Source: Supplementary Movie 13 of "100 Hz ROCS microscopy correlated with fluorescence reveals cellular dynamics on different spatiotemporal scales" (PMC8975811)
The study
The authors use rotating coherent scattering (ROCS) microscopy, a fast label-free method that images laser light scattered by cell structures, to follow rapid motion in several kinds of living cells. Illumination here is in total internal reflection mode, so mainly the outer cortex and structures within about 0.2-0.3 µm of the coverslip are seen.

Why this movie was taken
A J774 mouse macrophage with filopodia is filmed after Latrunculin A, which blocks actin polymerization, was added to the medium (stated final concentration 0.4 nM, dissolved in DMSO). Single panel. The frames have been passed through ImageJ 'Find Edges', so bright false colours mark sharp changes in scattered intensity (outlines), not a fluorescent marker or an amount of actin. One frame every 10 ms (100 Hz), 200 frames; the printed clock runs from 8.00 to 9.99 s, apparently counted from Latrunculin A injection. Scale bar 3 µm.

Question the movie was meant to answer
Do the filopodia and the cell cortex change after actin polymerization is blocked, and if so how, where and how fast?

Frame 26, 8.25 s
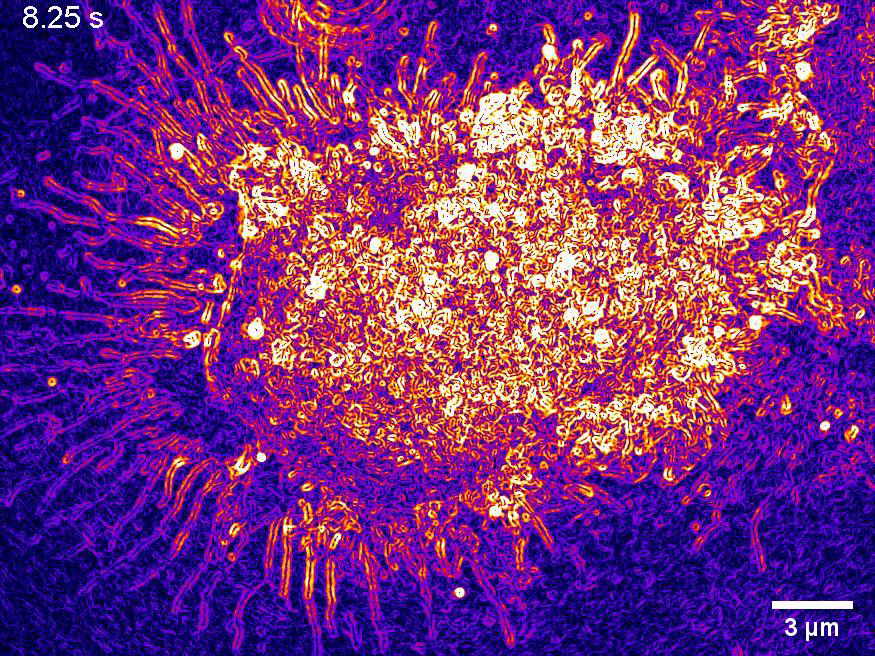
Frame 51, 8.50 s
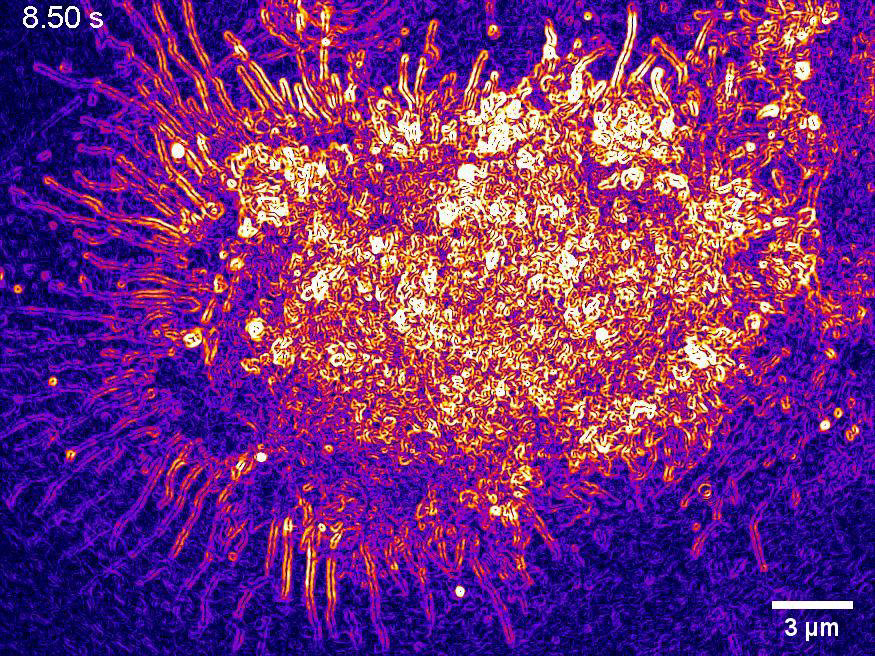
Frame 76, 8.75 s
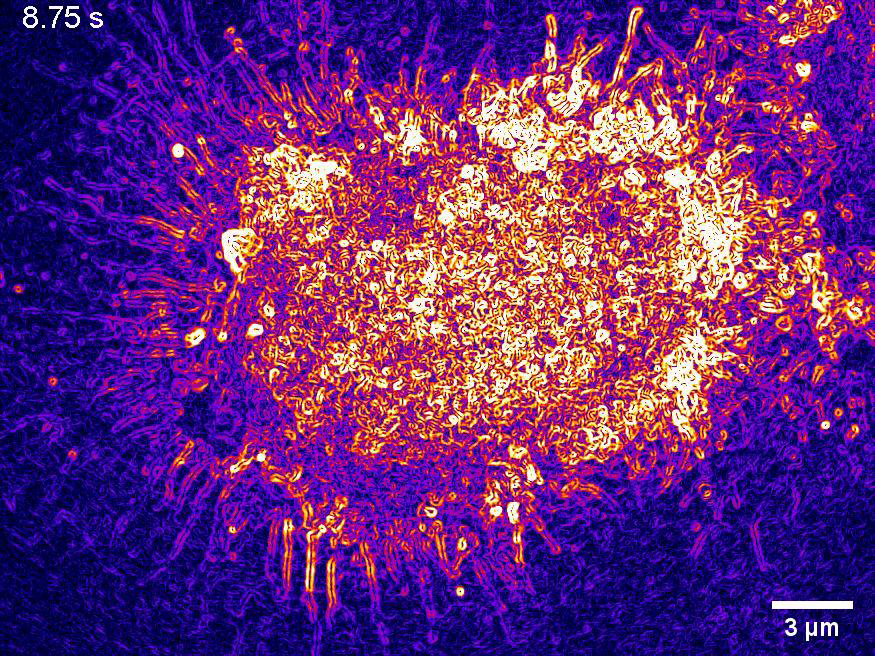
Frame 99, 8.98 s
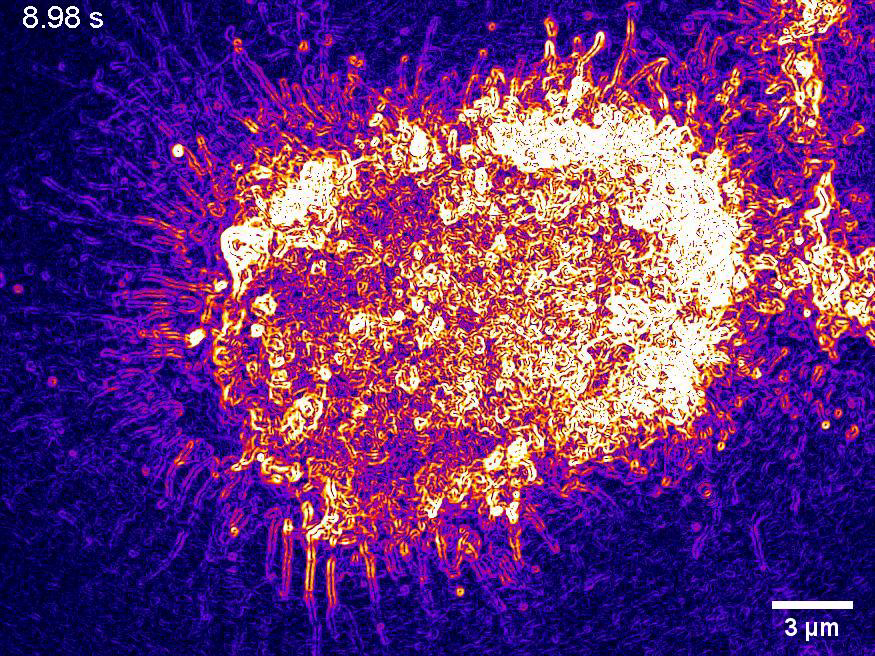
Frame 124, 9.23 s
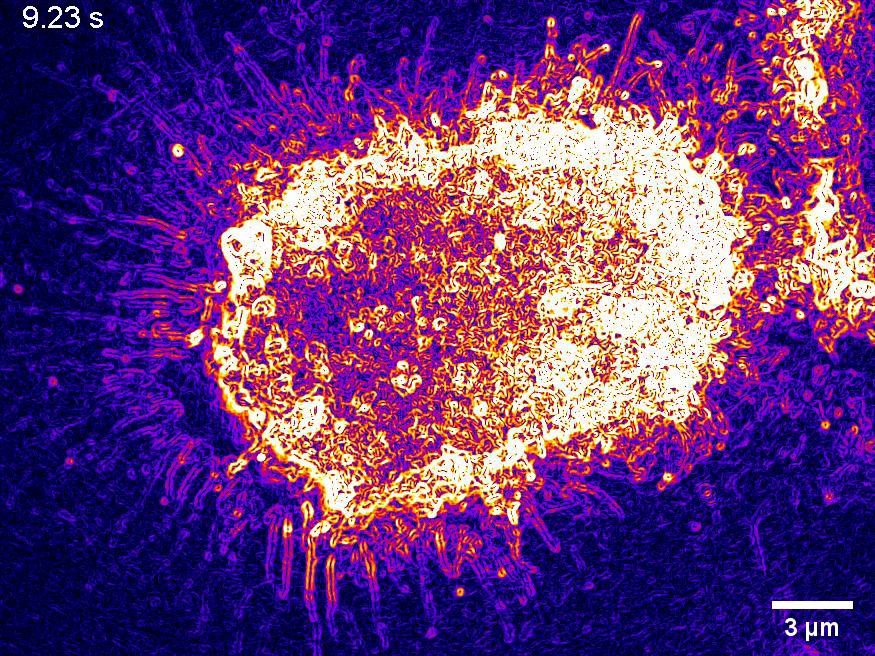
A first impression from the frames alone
Opposite changes in filopodia and cell body could come from one refractive-index front. Seen: filopodia, several specks on the glass and the concentric ring pattern outside the upper margin all weaken over about frames 52-74, while the cell margin starts to strengthen soon after. Established: a higher-index medium lowers the contrast of thin structures and deepens the evanescent field, and DMSO has a higher index than water. Inference: arriving DMSO solution could fade thin filopodia and specks while bringing more of the thick cell body into view. The earlier notes said uniform dimming could not give gains and losses together, but an index change could. It would not by itself explain the inward tip steps.

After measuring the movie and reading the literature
Even specks on glass fade after drug injection
In the two filmed macrophages given drug solution, objects outside the cell fade along with the thin filopodia, so part of the published "ultrafast filopodia retraction" is probably an optical change, although the movies do not show that it is a refractive-index front of DMSO.

The tests that would settle this, fixed cells or beads and a dyed injection, cannot be run on these movies, and the one control available goes against the idea: one cell given DMSO without drug shows no sudden change.

The observation itself stands. A macrophage's filopodia seem to vanish soon after latrunculin, which the paper reads as actin backbones flowing inward at 5 um/s. In Movie 13 the ring pattern outside the cell loses three quarters of its edge signal, bare glass over a third, and 5 of 7 specks about half or more, while 4 of 4 rim zones brighten from frames 72-81. In Movie 15, the same cell in intensity, 7 of 8 fitted spots fall by about 75% or more; three clearly return. Filopodia stay largely in register while they fade to a fifth, then look shorter and wavy.

A second drug-treated cell repeats the loss: a crescent on the glass, the ring and a neighbouring cell disappear within one to five 40-ms frames. It does not repeat the simultaneous gain. Its body dims first, 35 to 13, and brightens only over many seconds.

So in 2 of 2 drug-treated cells something outside the cell fades with the filopodia. An optical contribution is likely (about 65%), because debris should not respond to an actin drug. Its cause is untested. A refractive-index rise is plausible: TIR illumination depends on the medium index. But fully mixed DMSO changes the index by only about 0.0003, so an unmixed plume must be assumed.

Several measurements speak against one index front. Timing is only weakly directional (R2 0.08). Three of four specks fade 10-28 frames before their surroundings. The cell centre dims, 149 to 95, where deeper light should brighten it. Spots shift 1-2 px in different, roughly inward directions before and during early fading, which leaves a focus or scale disturbance open. Spot widths do not grow, but black-level clipping weakens that test.

The control cuts both ways. Its static objects hold steady apart from slow drift, so DMSO had no visible effect; equally, nothing there shows that the solution arrived during the recording.

The paper plots the opposite traces (Fig. 3e; Fig. S7), and no passage found mentions fading debris. Spurious bulk-index signals are known in label-free sensing (abstract). New here is only that objects outside the cell fade too, which weakens a purely actin reading. A single DMSO front remains unproven, about 35%.

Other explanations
1) Pure LatA response, the authors' reading (about 8% as the whole account). For: DMSO-only cell unresponsive; filopodia distort; cell body reorganises. Against: objects outside 2 of 2 cells fade; dose; the authors' own depolymerisation estimate of 27 nm/s against 5 um/s.
2) Real cell response (contraction, osmotic or solvent shock) together with optical loss (about 55% that it contributes). For: rim delayed and patchy, pattern decorrelation, wavy filopodia. Not separable in these movies.
3) Focus, scale or stage disturbance by the injection (about 20% as main cause). For: inward spot shifts of 1-2 px before and during early fading, whole-field onset in Movie 16 within two frames. Frame 7 there looks blurred. Against: trackable spots do not widen, but clipping weakens this test.
4) Laser power or display rescaling (about 3%). Against: 4 of 4 rim zones rise while specks fall.
5) Black-level clipping exaggerates loss in Movies 12 and 15; not sufficient, as Movie 13 edges and the brighter spots also fall.

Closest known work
Nearest opened: PMC8975811 (source): same movies and opposite traces, explained by actin retraction. What is left as new: the fading of objects outside the cell, and the doubt this casts on the control.
PMC4964612 (opened at keywords): TIR-ROCS contrast comes from local index changes under supercritical light; no solvent-exchange artefact in the passages read.
Abstract only: PMC12100722 (reflected TIR light as strong background), PMC8869329 (spurious bulk-index signals in plasmonic sensors; no cells), PMC5299216 (sub-micromolar actin drugs slow beads on 3T3 lamellipodia; about thousandfold higher dose range).
No re-examination of this result was found in searches 27-29, 34-36, 38, 39, which cover only open papers by title and abstract.

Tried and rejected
Single front: R2 0.08. Radial order: R2 about 0. Specks against surrounding annulus: frames 60 v 70, 63 v 73, 87 v 83, 78 v 106, so 3 of 4 specks fade earlier than their surroundings; not locked together. A common stage jolt (first draft) withdrawn: only 2 of 3 tracked spots move then, and spots elsewhere move in other directions. The Movie 16 'lat cresc' pattern correlation (0.87) discarded because its box contains caption lettering; a check box means used. The DMSO-only control is not perfectly flat: ring and filopodia pattern amplitude drift slowly to about 0.82 by 20 s, without a step. No optical model; Movie 14 not opened.

